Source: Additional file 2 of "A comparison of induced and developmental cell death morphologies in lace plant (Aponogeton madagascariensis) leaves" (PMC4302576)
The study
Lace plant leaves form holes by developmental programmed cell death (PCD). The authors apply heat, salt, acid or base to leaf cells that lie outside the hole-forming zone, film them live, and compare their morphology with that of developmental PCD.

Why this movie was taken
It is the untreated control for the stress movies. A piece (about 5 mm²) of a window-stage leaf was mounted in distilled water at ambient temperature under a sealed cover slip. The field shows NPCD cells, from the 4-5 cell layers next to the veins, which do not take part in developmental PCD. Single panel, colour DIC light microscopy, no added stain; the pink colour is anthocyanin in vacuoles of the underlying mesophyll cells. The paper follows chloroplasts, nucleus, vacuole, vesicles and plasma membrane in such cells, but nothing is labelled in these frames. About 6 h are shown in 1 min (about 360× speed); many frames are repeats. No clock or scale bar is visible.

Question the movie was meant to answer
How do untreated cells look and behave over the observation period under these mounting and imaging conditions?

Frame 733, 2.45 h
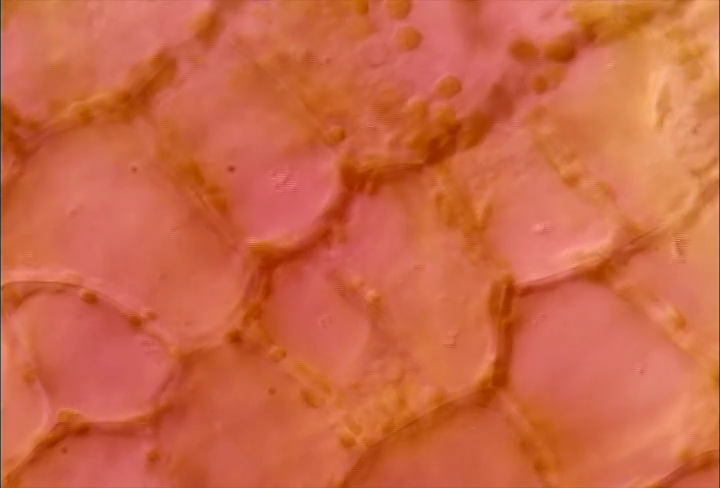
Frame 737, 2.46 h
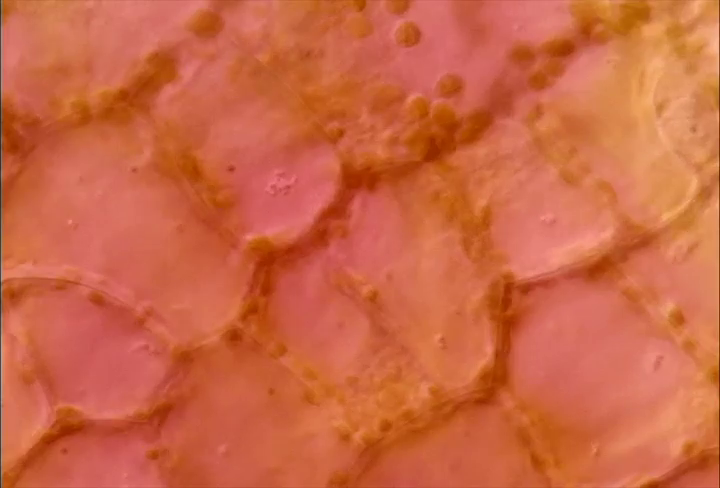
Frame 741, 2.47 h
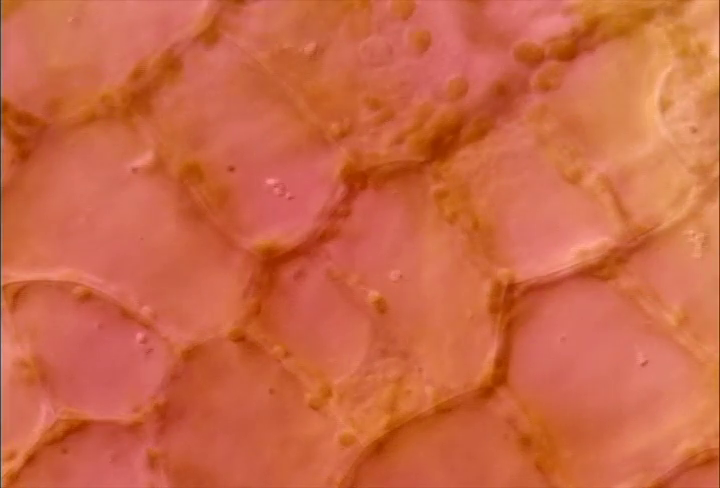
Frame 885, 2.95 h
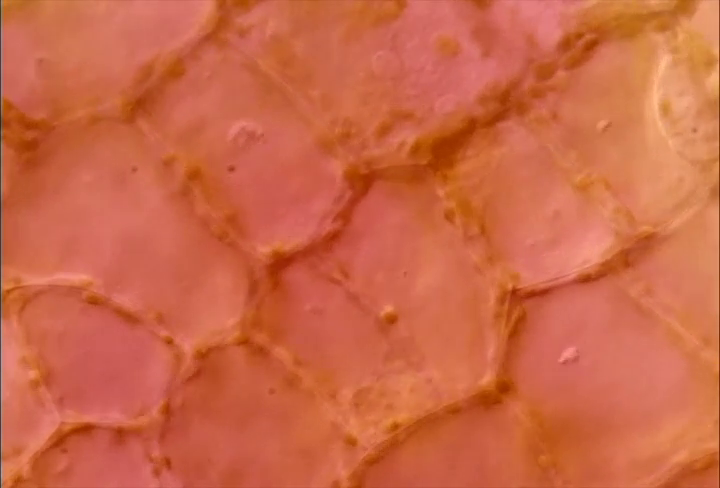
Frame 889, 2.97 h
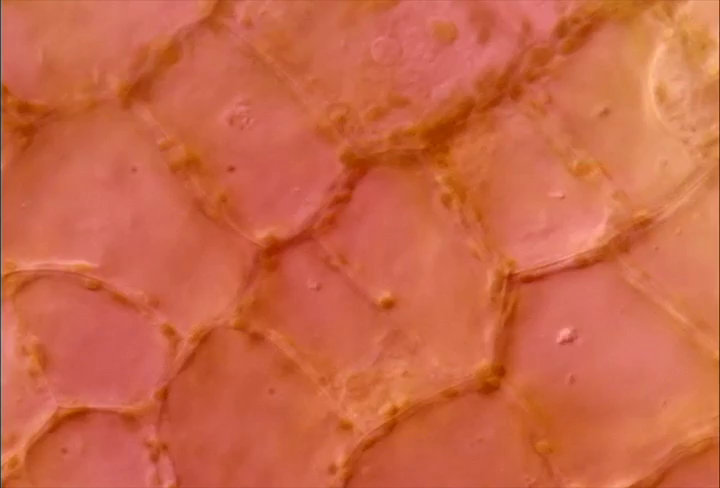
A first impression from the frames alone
Untreated surviving cells show larger refractile vacuolar aggregates late in the movie. Seen: small clusters are present early (lower-right cell at 0.00 h, large upper cell at 0.79-0.86 h). From about 4.1 h coarse branched clusters are visible in at least four cells, and the central cell shows them from about 4.9 h. Focus explains the abrupt step at 4.08 h. However, at a similar depth before 2.5 h (upper-cell chloroplasts equally sharp) the lower-right cell held only a small clump. Established: earlier lace plant work ties large vacuolar aggregates to late PCD, and reports little material in NPCD vacuoles (PMC6817616). Inference: the sealed mount or long illumination may start autophagy or precipitation without killing the cells, so this control may not be biologically neutral. Crystals such as calcium oxalate, or anthocyanic inclusions, are alternatives to autophagic material.

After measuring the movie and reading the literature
Vacuole clumps enlarge in some untreated leaf cells
In a six-hour film of untreated lace plant leaf cells, grape-like clumps in the vacuoles became larger in three of the six cells named by the first reader, but only one of these grew steadily without help from a change of focus, and what the clumps are made of is unknown.

The deciding test, total inclusion volume in z-stacks through whole vacuoles, cannot be run on this single-plane movie, and the paper offers no second untreated movie. Within that limit, clusters become larger in three of the six cells the first reader named. One more, the left cell, gains a cluster late; the right and central cells are supported by eye only, and a seventh vacuole shows none.

The strongest case is the cell above the centre. It holds one small clump at 1.7-2.0 h, a grape-like group at 2.45 h and a long branched cluster at 4.1 h. Its area rises from 305 to 487, 488, 548, 721 and 1169 pixels in successive windows. Between the focus jumps at frames 889 and 1225 the rank correlation with time is about 0.8 (blocks), although slow drift remains possible and two shorter runs show no trend.

The other two cells are weaker. The lower-right cell goes from 374 pixels at 1.5-2.0 h to 985 after 5.2 h, yet falls to 84-236 in between and does not rise before the refocus at 4.08 h. The small cell reaches 800-1000 pixels after 4.7 h, but had fallen to 60 just before that refocus and stayed small for half an hour after it. Focus-matched frames agree only at about 0.55. Focus alone is therefore a serious rival in these cells, and clumping of existing grains is not excluded in any.

What is seen is larger clusters in living cells. What is untested is their composition and cause. They resemble labelled aggregates in Fig 1E and the NaCl movie, which earlier work describes as organelle material and finds enlarged by autophagy modulators. Autophagic material is thus the likeliest reading, at about even odds. Mounting as the cause is not shown: stills of four other NPCD movies show no sustained build-up, although they were treated, and the authors report more aggregates in acid.

The paper describes its control as showing no obvious signs of stress and does not mention these clusters; all four figures were viewed and none shows the 6 h control. The nearest paper, PMC6817616, reports aggregates in drug-treated cells and little vacuolar material in control NPCD cells. What is left as new is a time course in three cells of one movie. The cells survive, as the paper says. The practical point is modest: aggregate increase should be scored against mounted controls before it is credited to a stressor.

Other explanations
Probabilities are for separate questions and overlap.
1) Focus only: about 0.2 as the whole story in the above-centre cell, about 0.35 in the other two. For: step at 4.08 h with the refocus; deeper late planes; no rise before it in 2 of 3 cells. Against: the above-centre series before the step and larger late clusters at roughly similar depth.
2) Clumping of existing grains at constant total mass: about 0.35. For: scattered single grains at 1.8-3.2 h. Not excluded without z-stacks.
3) Crystals or precipitate: about 0.2. For: refractile, branched. Against: rounded, no facets seen. Polarised light not available.
4) Anthocyanic inclusions: about 0.03; clusters are not darker or pinker than the vacuole.
5) Start of developmental PCD or slow normal fluctuation: about 0.12. Against PCD: pink colour kept, although the pigment lies in the layer below.
6) Dirt on the optics: rejected for the clusters, which move; one fixed speck is dirt.

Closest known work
Nearest opened: PMC6817616 (keyword passages). Same: window-stage leaves, VALAP-sealed mounts, 16 h distilled water used as starvation; AZD, rapamycin and concanamycin A gave large vacuolar aggregates; effects "most pronounced in NPCD cells". By TEM mock-control NPCD cells had "little to no material in the vacuole". Differs: drug treatments and 3 h end points; in the passages read no growth is followed in untreated NPCD cells. Its videos were not available.
PMC3466136 (opened by keyword): aggregates of chloroplasts and mitochondria enlarge as PCD advances; dying cells.
PMC4302576 (source, opened): aggregate increase under HCl and NaCl, not described in the control.
PMC11542923 and PMC6901504 (title and opening only): autophagy under sugar starvation in other plants.
Left as new: only the time course of clusters enlarging in 3 of 6 named untreated, surviving cells of one movie.

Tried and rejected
Raw texture per vacuole: driven by walls, chloroplasts and nucleus; central-cell texture was in fact highest in the first half hour and right-cell texture highest before 2 h, so neither supports growth. Detector on other movies: 45C left cells dominated by chloroplasts; 100 mM NaCl by text labels (2095-2376 px); 2 clean 45C vacuoles near zero, without a positive case in that movie, so they do not count as absence. Left-cell early values are a fixed speck; above-centre values after 4.65 h are chloroplasts. Focus matching weak, 0.54-0.77. Frame-to-frame motion (6.8 to 4.1 to 5.5) is confounded by focus and not read as streaming. Searches for slide-sealing or excision effects found no direct match.

